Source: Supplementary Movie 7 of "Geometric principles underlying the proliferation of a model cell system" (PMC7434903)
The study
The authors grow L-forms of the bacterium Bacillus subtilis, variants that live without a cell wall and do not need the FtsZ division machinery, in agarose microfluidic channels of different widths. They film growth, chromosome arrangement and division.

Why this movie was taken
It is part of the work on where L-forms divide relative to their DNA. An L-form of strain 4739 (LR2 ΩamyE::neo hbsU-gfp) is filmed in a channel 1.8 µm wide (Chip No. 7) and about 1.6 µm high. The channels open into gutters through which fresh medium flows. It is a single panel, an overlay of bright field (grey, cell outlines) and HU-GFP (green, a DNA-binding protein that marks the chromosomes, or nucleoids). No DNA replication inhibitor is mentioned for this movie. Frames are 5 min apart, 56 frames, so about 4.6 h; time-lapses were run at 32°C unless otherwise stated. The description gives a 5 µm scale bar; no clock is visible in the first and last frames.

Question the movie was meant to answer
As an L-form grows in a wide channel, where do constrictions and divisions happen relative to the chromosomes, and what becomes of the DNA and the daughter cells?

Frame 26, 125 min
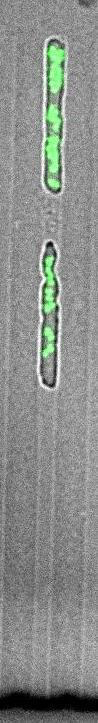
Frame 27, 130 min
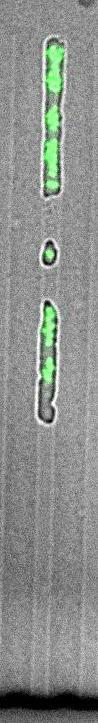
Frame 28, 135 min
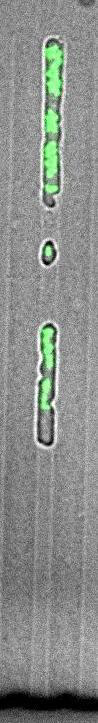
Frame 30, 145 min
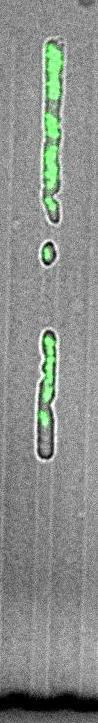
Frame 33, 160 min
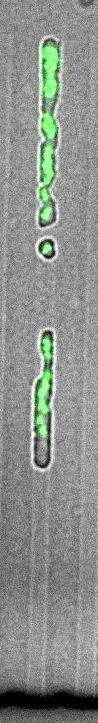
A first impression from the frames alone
A stuck rear and an advancing body repeatedly stretch a neck: stick-slip that either cuts the cell or recoils. Seen: at 125 to 130 min the slim rear is left behind as the small cell, near the old rear pole's place, while the body moves about 4 µm gutterward. From about 145 to 170 min the next rear pole again stays fixed while the tip advances and the region between thins. Between 170 and 175 min that rear lets go, the thin tail disappears into the body and the cell shortens. Thus one geometry gives two outcomes. Inference: the rear may adhere to the channel while the body is pushed or pulled gutterward, so some L-form divisions could be driven by external tension and not only by surplus membrane. Ordinary folding at the rear with incidental sliding remains possible.

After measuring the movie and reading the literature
Held-back rear thins a wall-less bacterium, then releases
In one wall-less bacterium, the rear end stayed put in a channel while the cell grew longer and its rear thinner; then, within five minutes, the rear let go, the thin part vanished and the cell slid several micrometres toward the exit.

Wall-less L-forms of Bacillus subtilis are thought to divide because membrane accumulates faster than volume. The first reader proposed that a stuck rear and a moving body stretch a neck, which either cuts or recoils. The tests that would settle the cause (second-scale imaging, flow stopped or reversed, passivated walls) cannot be run on this material. What I can show is the release half, in one event of one cell; the cutting half was directly seen in none of the two events, and the full sequence in none of five other movies.

The clear case is the gutter-side cell at 135-175 min. After registration, its rear slows and then stays within 0.1 µm for 15 min while its tip advances. Length rises 21% but projected area only 4.4%; the rear narrows from 15.0 to 8.7 px and the front hardly changes. Between 170 and 175 min the rear jumps 5.2 µm and the tip 3.4 µm, area is unchanged and the rear regains full width. The cell, previously creeping, then slides 3-4.5 µm per frame, as if a brake had let go.

The cut at 125-130 min is compatible but weaker. The small cell lies exactly where the rear pole had been and stays for 40 min as the body moves 3.0 µm. Yet that rear was moving until the last frame before the cut, and the cut was not at the neck visible earlier. Whether motion closed the neck, or closure freed the body, is lost in the 5-min gap.

Several measurements caution against a strong reading. Another constriction in the same cell relaxed between f29 and f30 without a release. The release shares its interval with a field jump, a division of the mother and a shift of the small cell, so a disturbance may have triggered it. Evidence for a pull is one drifting speck and the absence of a visible push; evidence for sticking is a rougher vacated channel. Neither force nor adhesion was measured.

Separation followed by sliding recurs in Movies 3, 5 and 8, which ordinary division would also give. The paper prints 125, 130 and 170 min in Fig. 4 but discusses chromosomes; it mentions drag, irregularities and escape. Supplementary Figs 3 and 4 add no pole tracking. It is the only paper I opened; nearer ones were seen as abstract openings.

I judge this a modest single case of probable load-assisted, reversible necking. It says nothing about L-form division in general.

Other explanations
1. Surplus membrane makes the neck (the paper's mechanism) and sliding is incidental. About 0.3 as whole account of event 2, about 0.5 for event 1. For: constrictions form all along these cells, also where nothing is seen to pull; the f29 neck came and went without release; event 1 has no observed stretching. Against in event 2: length gain without matching area gain, narrowing restricted to the part behind, loss of the neck exactly at release. The two are compatible; excess area may be what permits thinning.

2. A chip or flow disturbance triggers the slips. About 0.35 as trigger (overlaps the best reading). For: field jumps at 22>23 (4.3 px), 25>26 (10.2), 35>36 (5.6); at 35>36 the mother also divides and the small cell moves 8 px. Pooled Movies 3, 7, 8: division or loss in jump intervals 6 of 10 versus 30 of 128 others, Fisher p=0.02, exploratory, intervals picked by eye. Against: 26>27, 37>38 and 38>39 have large changes with jumps near 0.5 px; main-movie Spearman rho 0.41, p=0.11; jumps may be crop or stage resets.

3. Drift, splice or segmentation error. <0.05 for the sliding, which remains after registration with neighbours still and area conserved. More possible for single-frame neck widths.

4. Growth alone. About 0.1: area +4.4% cannot give length +21% without narrowing.

5. Piston pressure from the growing mother. About 0.1: mother tip advances 4 and 10 px while the daughter goes 36 and 22.

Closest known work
Nearest paper opened: PMC7434903, the source (by keyword; it is the only paper I opened). Same: this cell, escape, persistent constrictions, wall drag and irregularities. Differs, and what is left as new: the pole tracking in one cell, that is a rear held for 15 min, thinning at near-constant area, and a deep neck undone with whole-cell sliding.

Not opened, abstract openings only: PMC4244569 (L-form blebbing and tubulation from altered membrane synthesis; no held pole mentioned), PMC10963365 (reproduction of wall-less Gram-positive cells under environmental conditions; likeliest place for overlap, unread), PMC9961397 (simulated growing vesicles reproducing L-form shapes; no external load mentioned). From memory, untested: shear-driven division of filamentous vesicles; traction-driven division of adherent cells. Searches gave no direct match.

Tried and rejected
Drift as cause: rejected after registration. Growth-only elongation: rejected by area versus length. Piston from the mother: disfavoured. Simple recoil in event 2: revised, because the tip also went 3.4 µm forward. Neck reversal as unique to release: rejected, since the f29 neck relaxed without one. Jump-triggered slips: suggestive, exploratory. Visible fixed obstacle at the pinning sites: nothing obvious in the early mean image of the empty channel; small irregularities not excluded. Speck tracking in Movie 8: too ambiguous to use. First supplement page: title page only.

